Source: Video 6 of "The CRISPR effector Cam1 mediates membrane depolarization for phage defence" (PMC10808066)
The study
The authors put a type III-A CRISPR system carrying Cam1 from Nitrosococcus halophilus on a plasmid in Staphylococcus aureus RN4220, and test what Cam1 does when the system recognises a phage transcript.

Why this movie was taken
It is part of a set following individual bacteria after phage infection. By its caption, the cells carry Cam1, Cas10 with its DNA-cutting activity inactivated (dCas10), and spacer spc14, which targets a transcript made early in infection. The main text instead cites Video 6 for the control with no targeting spacer, so the strain is not certain. The phage, ΦNM1γ6-GFP, makes GFP early in infection; green marks cells expressing it. Single panel: phase contrast (grey) with GFP overlaid, in a microfluidic chamber at 37 °C. Images were taken every 2 min for 17 h (printed clock 0 to 1020 min): medium (BHI with calcium) for 1 h, phage (about 10^7 PFU per µl) for 15 min, then medium again. The printed label gives the medium. No scale bar is visible in the frames supplied.

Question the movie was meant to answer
What happens to individual bacteria, in GFP signal, growth and integrity, after exposure to the phage?

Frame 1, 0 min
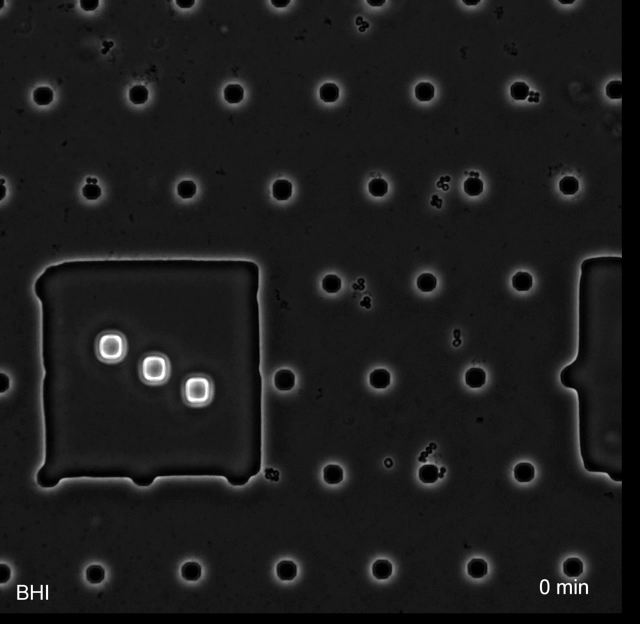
The system is *Staphylococcus aureus* growing in a flow chamber before it meets a phage. These cocci divide in successive perpendicular planes and daughters often stay attached, which explains the small groups, from pairs to about eight cells, scattered among the chamber's support posts, with one apparently lone coccus.

In type III-A immunity, as known from other work, a Cas10–Csm complex uses a guide RNA to recognise a complementary phage transcript. Cas10 then cuts DNA through one domain and makes cyclic oligoadenylates, the second messengers that activate accessory proteins, through another. With DNA cutting disabled, protection should rest largely on Cam1, a membrane protein with a sensor domain for such messengers, although Csm can still cleave target RNA. If this is instead the no-spacer control, infection should proceed without that response.

ΦNM1γ6-GFP must adsorb, which the calcium probably helps, then inject its DNA and express early genes. GFP will therefore report early infection, not its outcome; growth, arrest or lysis must be read from the cells.

Now the cells are in BHI, an hour before phage, and none shows GFP, as expected without infection. Most are intact, dark cocci; a few have paler centres, perhaps from focus or poorer condition. One frame cannot show whether they are growing.

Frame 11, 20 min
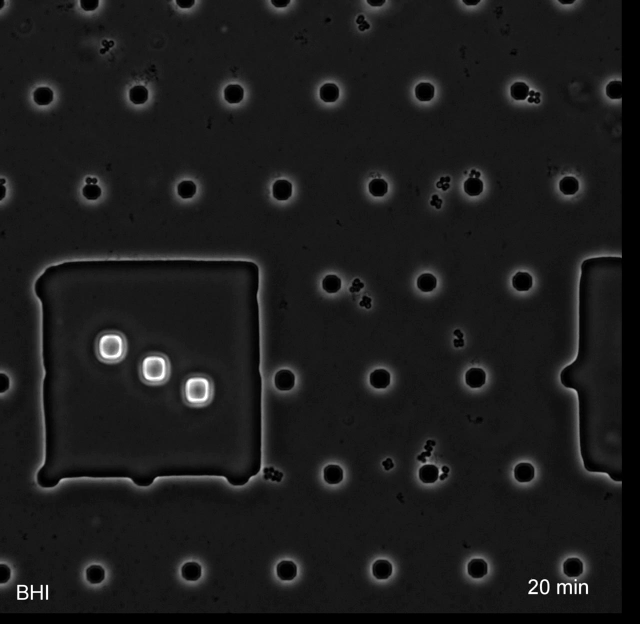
The cocci are growing and dividing in BHI, so they should meet the phage as active hosts, with the ribosomes and energy supply that phage genes depend on. The clearest case is the cluster at the corner of the large pillar, which lengthens steadily over the 20 min as its cell outlines become more distinct. Other groups gain less, reasonable for an interval that is probably shorter than one division cycle in rich medium. Sister cells stay attached, probably because the wall between them is not yet fully split.

The earlier "lone coccus" was probably not single: it becomes a compact, dark group of about four within roughly 6 min, too fast for two rounds of division. More likely, a small group was standing on end or out of focus and then tipped or settled. Pale centres elsewhere have also largely darkened, which argues against those cells being in poor condition.

No cell shows GFP or visible lysis, giving a healthy pre-infection baseline.

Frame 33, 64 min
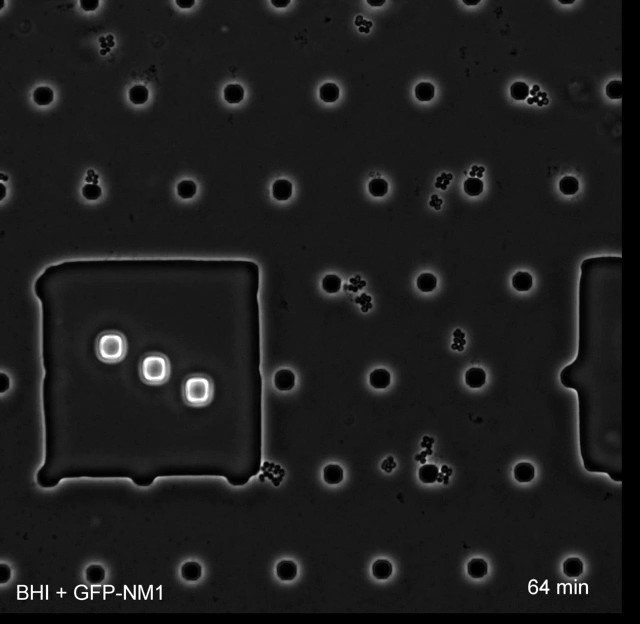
The cocci carry on growing and dividing until the phage arrives, and most groups gain about half again in cell number over 44 min. The pair above one post becomes about four cells, the free-standing group of four or five becomes about seven, and the corner cluster spreads from about eight to roughly a dozen, while one compact four-cell group still shows only four outlines. Division in successive planes turns these groups into grape-like clusters. Cell counts and the area the cells cover both give a doubling time near 70 min. That is slower than the best rate in rich medium, perhaps because the cells are still adapting to the chamber or bear a plasmid cost, although overlapping cells make the figure approximate.

The medium now contains ΦNM1γ6-GFP, by protocol for only about 4 min. No cell shows GFP or lysis, as expected: phage must first reach the cells, adsorb and inject DNA, then GFP must be made and mature. The absence of signal therefore says nothing yet about immunity. If spc14 is present, Cas10 can respond only once its target transcript exists.

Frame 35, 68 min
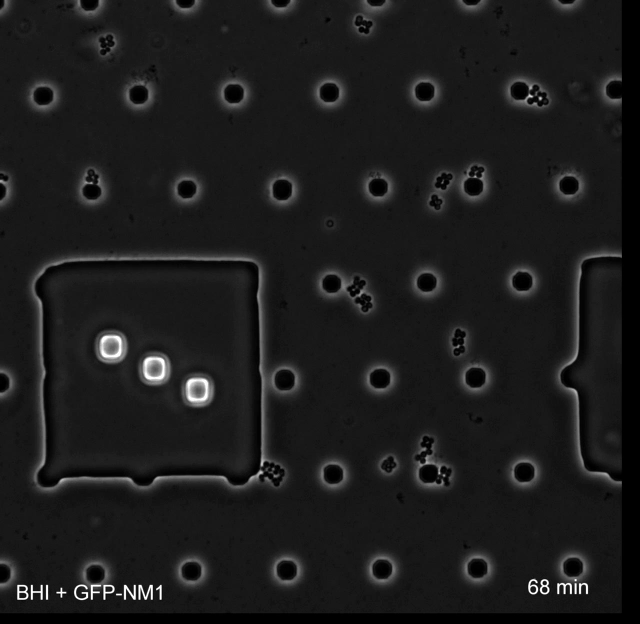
The cocci show no visible response yet after about 8 min of phage exposure by protocol: every group stays dark and intact, without GFP or lysis. Their outlines suggest that growth has not abruptly stopped, but 4 min is too short to measure it. Phage are probably adsorbing now, since related staphylococcal phages bind wall teichoic acid within minutes, and some may already have injected DNA; neither step is visible here. GFP must still be made, fold and mature, so transcription of early genes, including any spc14 target, could begin before the reporter appears.

The only clear changes are positional. The free-standing group lengthens slightly as its cells shift, and the upper of two neighbouring groups beside a post turns so that they now nearly touch. Flow could cause this, as could daughters hinging apart after wall splitting, so neither movement is evidence of infection or Cam1 activity.

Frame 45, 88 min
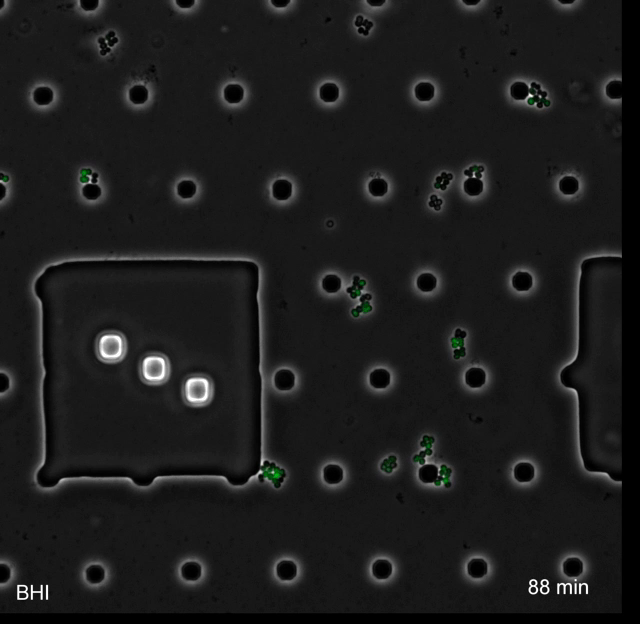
Phage DNA has entered many of the cocci and its early genes are being expressed. GFP is absent at 78 min, faint in several groups by 82 min and clear in most by 88 min, roughly 20 min after phage arrived. That lag is reasonable for adsorption, injection, transcription, translation and GFP maturation together, and no lysis has been seen that could have released a second wave of phage.

Attached sister cells differ: bright cocci sit beside dark ones, because each has its own cytoplasm and is infected separately. Brightness probably reflects when infection began and how many phage entered, though overlapping cells may exaggerate it in the corner cluster. The two groups lying farthest beyond the large pillar's top edge remain dark, so they are either uninfected or delayed.

If spc14 is present, its early target is probably now transcribed in GFP-positive cells. Their rising signal shows that any Cam1 response has not yet prevented GFP accumulation, although maturation of existing protein could contribute. The cells remain intact, so their fate is still open.

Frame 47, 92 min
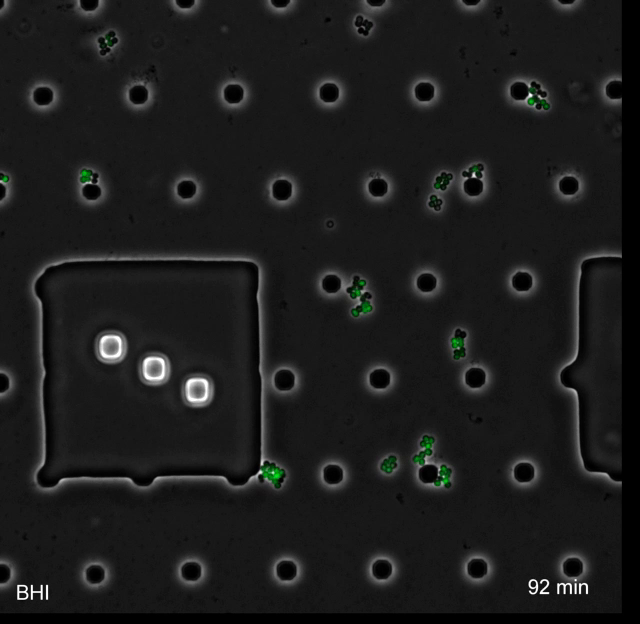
The infected cocci keep accumulating GFP, and a few more cells become positive, so phage gene expression is continuing, or protein made earlier is still maturing. GFP brightens in the corner cluster and around the post beyond it. One of the two groups that was dark at 88 min now has a weakly positive cell or two, while the other stays dark.

By protocol, phage supply ended about 17 min ago. With no lysis seen, these late cells were probably infected in the first exposure, by phage that adsorbed or injected later or expressed their genes more slowly. Some dark cocci attached to bright sisters remain dark, so infection is not visibly passing between neighbours.

Cells stay intact and groups hardly enlarge, but 4 min is too short to call arrest. Any Cam1 response has still not visibly stopped the GFP rise, which fits either possible strain.

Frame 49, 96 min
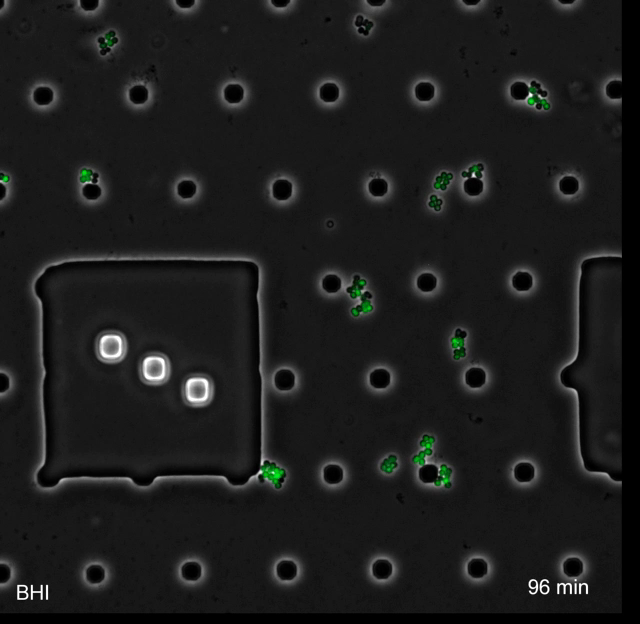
The infected cocci are still gaining GFP, most clearly where expression began late or weakly. The two neighbouring groups beside one post, including the small four-cell cluster, brighten across most of their cells, and the weakly positive group noted at 92 min strengthens. In the brightest cells the proportional gain is smaller. Continued synthesis would require working host ribosomes and energy supply, but chromophore maturation alone could add signal for several minutes, so the rise does not prove that the cells remain metabolically active.

Several dark cocci remain dark beside bright sisters, as at the end of the elongated group, and the other late group is still almost entirely negative. These cells may be uninfected, or infected but slower to express phage genes; darkness at this point cannot tell the two apart.

No cell has visibly lysed or clearly divided. About 36 min after phage arrived, lysis may simply not be due yet, since related phages often need longer; intact cells therefore do not yet indicate protection by Cam1.

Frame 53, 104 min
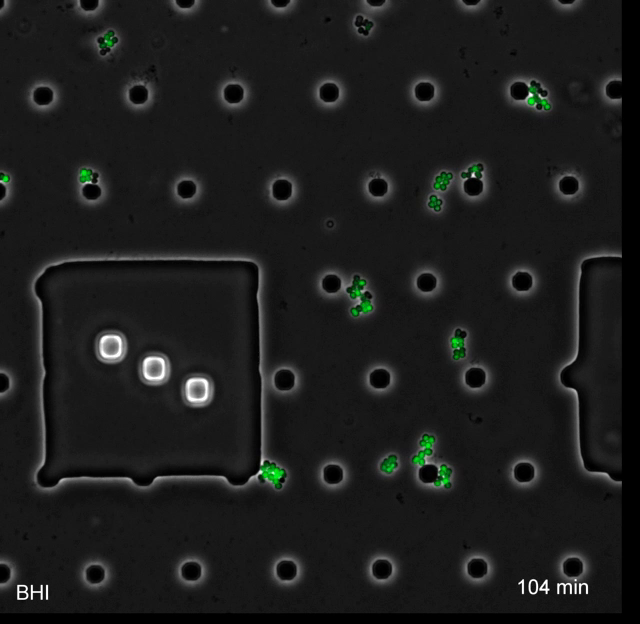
The infected cocci add GFP across the field, about 40% more in 8 min, so phage gene expression or maturation of its product is still going on in nearly every positive group. The late starters gain most in proportion: the two neighbouring groups beside one post roughly double. The brightest groups, such as the corner cluster and the chain above the lower post, also go on rising rather than levelling off. The last almost negative group gains only a faint signal in part of its cells, and several dark cocci stay dark beside bright sisters.

Group outlines and cell arrangements are nearly unchanged, and I see no clear division. At the pre-phage pace, groups should gain only about 8% in 8 min, too little to detect here, so this neither shows nor excludes a slowing of growth. Phage takeover of host metabolism could slow growth, as could Cam1 activity if spc14 is present.

No coccus has lysed about 44 min after phage arrived, which still fits either strain.

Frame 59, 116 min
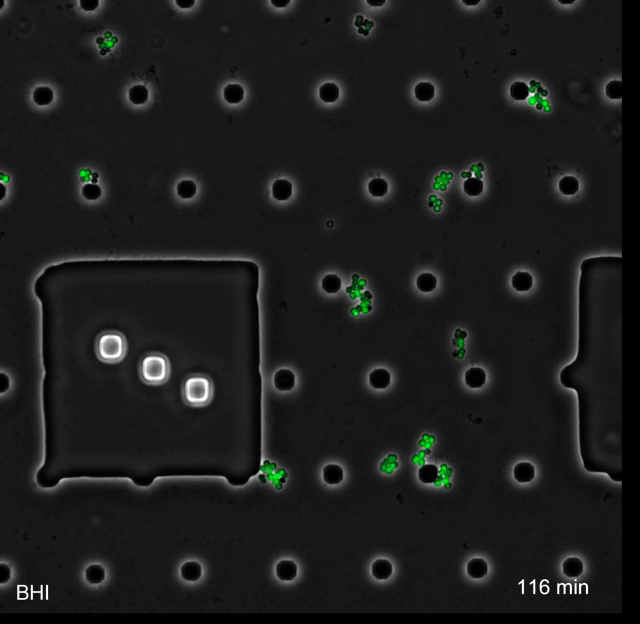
Individual infected cocci now begin to lose their GFP abruptly, most likely because their envelopes fail and the cytoplasm escapes. The first is a bright cell of the elongated group between 104 and 106 min. The chain above the lower post and the corner cluster each lose one by 110 min, then the small group on the post beyond the large pillar's top edge loses one by 114 min. By 116 min two more cells of the elongated group, the edge of the large group, a second spot in the corner cluster and one cell of the small four-cell group have also gone dark. Neighbouring cells meanwhile keep gaining GFP, so bleaching or a focus change is unlikely, and GFP is normally too stable for turnover or dilution to remove it this quickly.

Phage lysis fits the timing, from about 45 min after phage arrived: holin and endolysin, as in related phages, would breach membrane and wall. The staggered losses fit separate infection times. Released progeny cannot be seen. Cam1-dependent membrane damage is an alternative if spc14 is present, but disrupting ion balance alone should not release GFP. Lysis would mean that these cells, at least, were not protected; it does not identify the strain, because immunity that fails at this phage dose would look the same.

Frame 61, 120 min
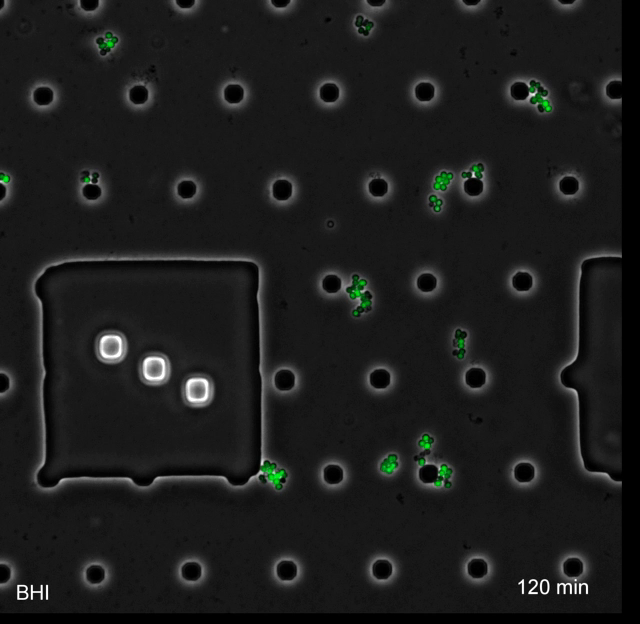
Infected cocci keep losing their cytoplasm one at a time, and the pace is picking up. In the small group on the post beyond the large pillar's top edge, GFP fades over both 2-min steps until one bright cell and two weak ones remain. The chain above the lower post loses about half its signal as one cell goes dark by 118 min and more by 120 min. Bright cells are also lost beside the lower post, in the far group and at the lower end of the large group. Each loss takes about 2 to 4 min, while attached sisters hold their signal, which again points to individual envelopes failing.

Some emptied positions keep a faint or dark cell outline, probably wall remnants that endolysin has not yet fully dismantled, though uninfected neighbours confuse this. That staggered breakdown favours phage lysis over a shared arrest, but does not identify the strain.

The two groups beside one post, where GFP rose later, remain largely bright, apart from the cell already lost, consistent with a later lysis time. In the upper-edge group, cells that were dark at 104 min now show weak GFP, a slow first expression: phage released by the earliest losses, about 15 min ago, would probably need longer to give signal.

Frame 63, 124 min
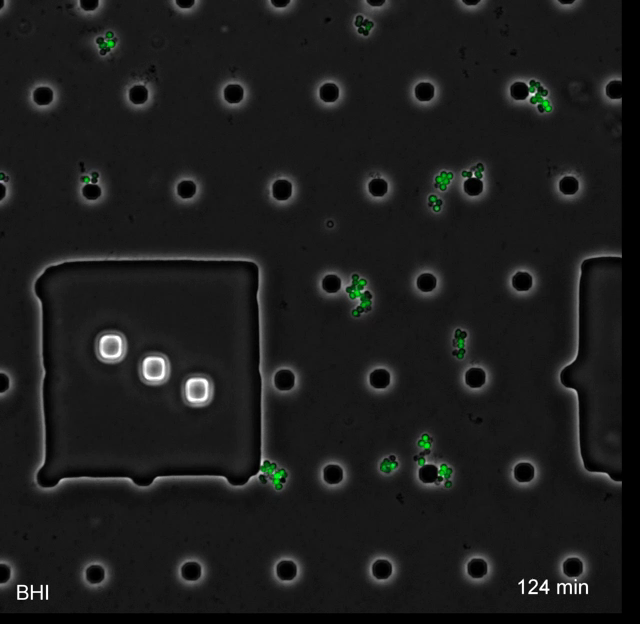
The infected cocci go on breaking open one by one. The free-standing group near the lower post still looks intact and bright at 122 min, but by 124 min it has lost about half its GFP, leaving a smaller, dimmer cluster with a dark cell at its edge. Such a change within one 2-min step fits sudden envelope failure rather than slow protein loss. The corner cluster loses more of its centre, and the group at the edge of view goes mostly dark, in the same step. Beside the lower post, one bright coccus is already a pale remnant at 122 min and is barely visible at 124 min, probably as its wall is dismantled.

In the small group beyond the large pillar's top edge, dark material now sits away from the cells, perhaps a wall remnant coming loose, though a displaced dark cell is possible.

The two later-expressing groups are starting to follow: the upper one loses a cell by 122 min and the lower one a second cell by 124 min, while their other cells stay bright. If phage has caused these losses, about an hour after it arrived, then any immunity present has not saved these cells; the strain remains unresolved.

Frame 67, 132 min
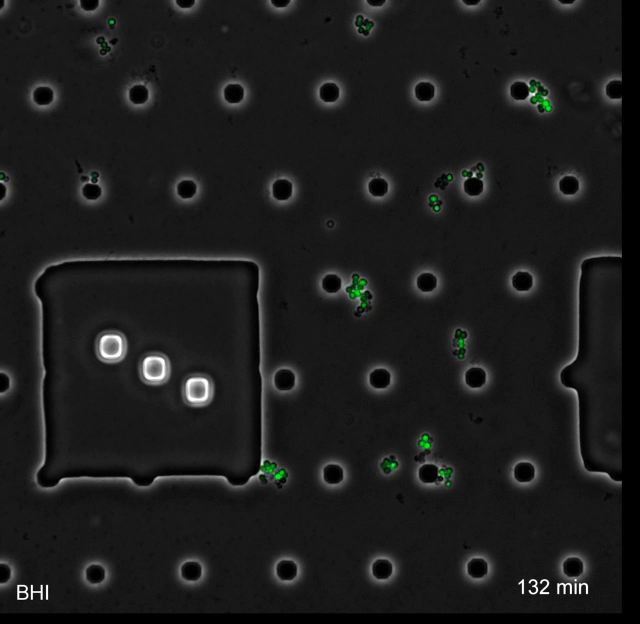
The late-expressing cocci are now lysing too, fitting the later lysis time I suggested. In the upper of the two neighbouring groups, about five cells are still bright at 128 min, two at 130 and one at 132. Shrunken, irregular dark remnants replace them, so this looks like rupture rather than loss of fluorescence from intact cells. GFP escapes before the remains disperse, probably because cytoplasm leaks through the first breach while endolysin is still digesting the wall.

Elsewhere, the lowest bright cell of the large group empties between 128 and 130 min, the small group beyond the large pillar's top edge loses its last clearly bright cell by 128 min, and lower cells of the corner cluster go by 132 min. In the group beyond that post, the brightest cell empties by 128 min; by 132 min a still-bright sister has come free of the group, probably because the lysed cell linking them has disintegrated.

Survivors, including the lower neighbouring group's two bright cells, show no clear growth. The upper-edge group continues its faint, slow rise. No sudden new set of positive cells appears about 72 min after phage arrived, so second-round infection is not evident.

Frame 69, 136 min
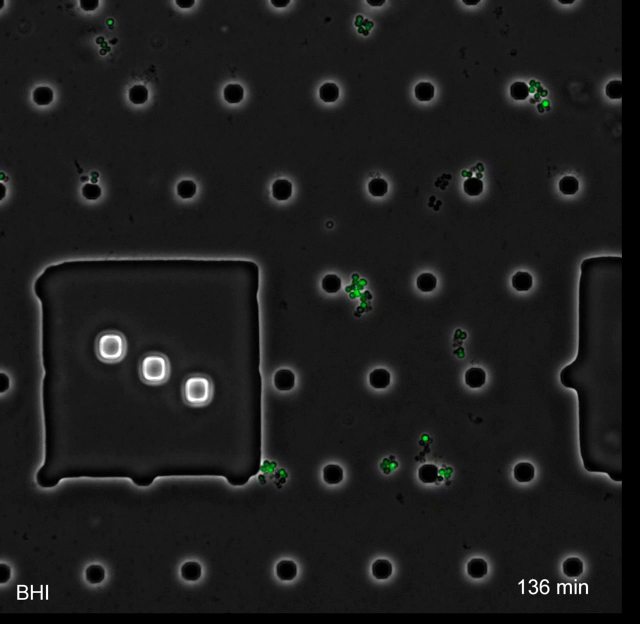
The infected cocci keep lysing singly, and the last bright cells of the two late-expressing groups are now lost. The upper group's remaining positive cell empties by 134 min. In the lower group one of two bright cells goes dark by 134 min, while the other looks unusually small and intense, then leaves only a dark body by 136 min. That brief intensity may mark the cell rounding up or changing optically as its wall fails, but one frame cannot show this. So infection in these late groups probably ran its full course, just delayed.

The group above the lower post drops from three bright cells to two, then one, and the corner cluster loses another third of its signal. The elongated group empties at its middle, leaving pale remnants between surviving end cells. In the far group most of the brightest cells empty while dimmer sisters remain, perhaps because those were infected later or express phage genes weakly.

The upper part of the large group stays mostly bright and intact. The upper-edge group, dark longest, keeps gaining weak GFP without losing an obvious cell, so slow expression and late lysis do not go hand in hand everywhere. No cell clearly divides, and no field-wide second round is evident.

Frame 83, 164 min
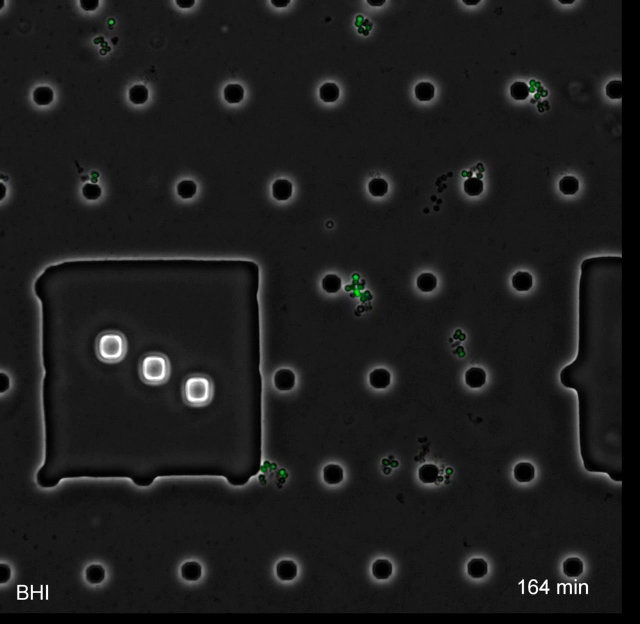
The wave of cell breakage has slowed, leaving a minority of infected cocci that neither burst nor divide. The brightest cells are still lost abruptly: one in the corner cluster by 148 min, one at the end of the far post's group by 150 min, the last bright cell above the lower post and a cell of the large group by 152 min, and the brightest of the nearby free-standing group by 154 min. The large group loses another between 160 and 162 min, as the group beside the lower post becomes mostly negative. The bodies left by the two late-expressing groups separate, probably as endolysin weakens their wall connections.

The other change is a slow gain. In the upper-edge group two attached cocci brighten steadily until they rank among the brighter cells left, and a previously dark coccus in the group beyond the post above the large pillar turns weakly positive. The upper-edge pair was already faint before progeny could act, so it is probably a slow first infection; the other cell could equally be infected by released phage.

The remaining positive cells keep their outlines and do not clearly divide. At the pre-phage pace, 28 min should have added about 30%, so arrest is now likely. Incomplete infection could explain it, as could Cam1 activity if spc14 is present.

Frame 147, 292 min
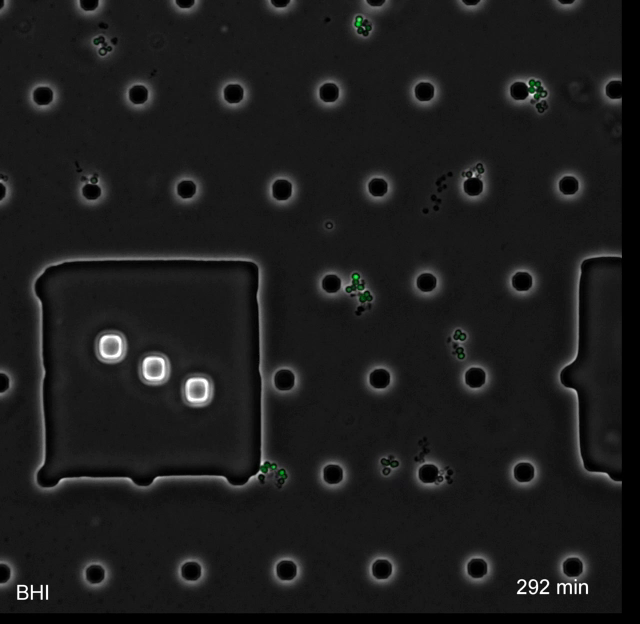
The remaining infected cocci have settled into a long standstill, with most envelopes intact but no division. A few late losses come first: a bright middle cell of the large group and the coccus that detached from the group beyond the post above the large pillar are lost by 186 min, and the cell beside the lower post goes dark by 206 min. Weak signals on two other posts also fade. After that, the far group and the rest of the large group barely change.

Phage-encoded GFP still accumulates slowly in a few cells. The upper-edge pair goes on brightening until about 250 min and then holds, and a dim coccus at the margin of the corner cluster brightens to about 250 min, then goes dark by about 292 min. These cells must have been able to make protein for up to two to three hours after phage arrived. They could be slow first infections or cells infected by progeny.

At the pre-phage pace, 128 min allows almost two doublings, yet no group expands, which makes arrest convincing. Stalled infection or, if spc14 is present, Cam1-driven membrane depolarisation could explain it, but the set's no-spacer movie also leaves late-expressing, non-dividing cells, so arrest alone does not report Cam1. Some cells dark at 96 min have proved to be late expressers rather than uninfected. No field-wide second wave is visible.

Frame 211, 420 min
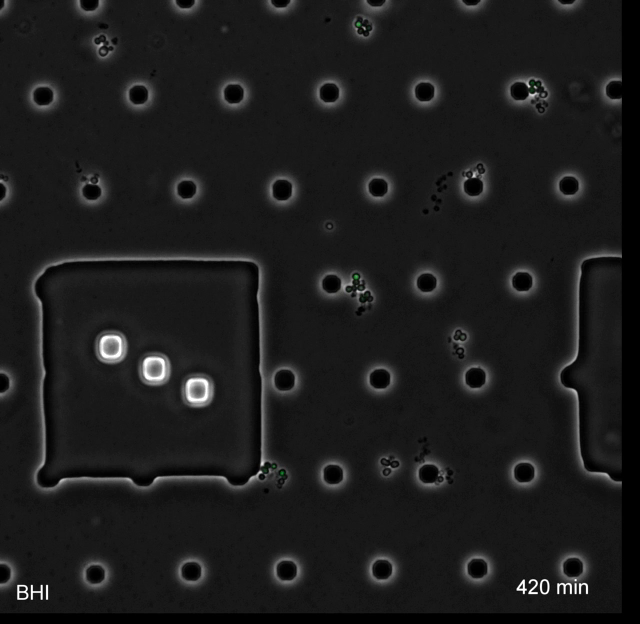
The persistent infected cocci remain arrested, and their GFP, steady for the previous hour and a half, now declines in two ways. Some cells lose it suddenly: single cells at the end of the elongated group and in the far group go dark between about 304 and 318 min, and the upper cell of the bright upper-edge pair empties between 344 and 348 min while its sister stays positive. These steps look like late envelope failure, hours after the main wave.

On top of this, every remaining positive cell fades gradually from about 310 min, and by 378 min the free-standing and elongated groups are almost negative. Bleaching by constant exposure should have shown earlier, so the common onset suggests something shared, such as a change in illumination, medium or cytoplasmic pH, as well as proteolysis or slow leakage without new synthesis. Fading therefore does not show that these cells have cleared the phage.

The pale lowest coccus of the group beyond the post above the large pillar swells slightly, without dividing, as its weak GFP disappears; a failing wall or lost turgor control is possible. No group expands and no cell newly gains GFP six hours after phage arrived. Lasting arrest fits failing or dead cells, or Cam1 activity if spc14 is present.

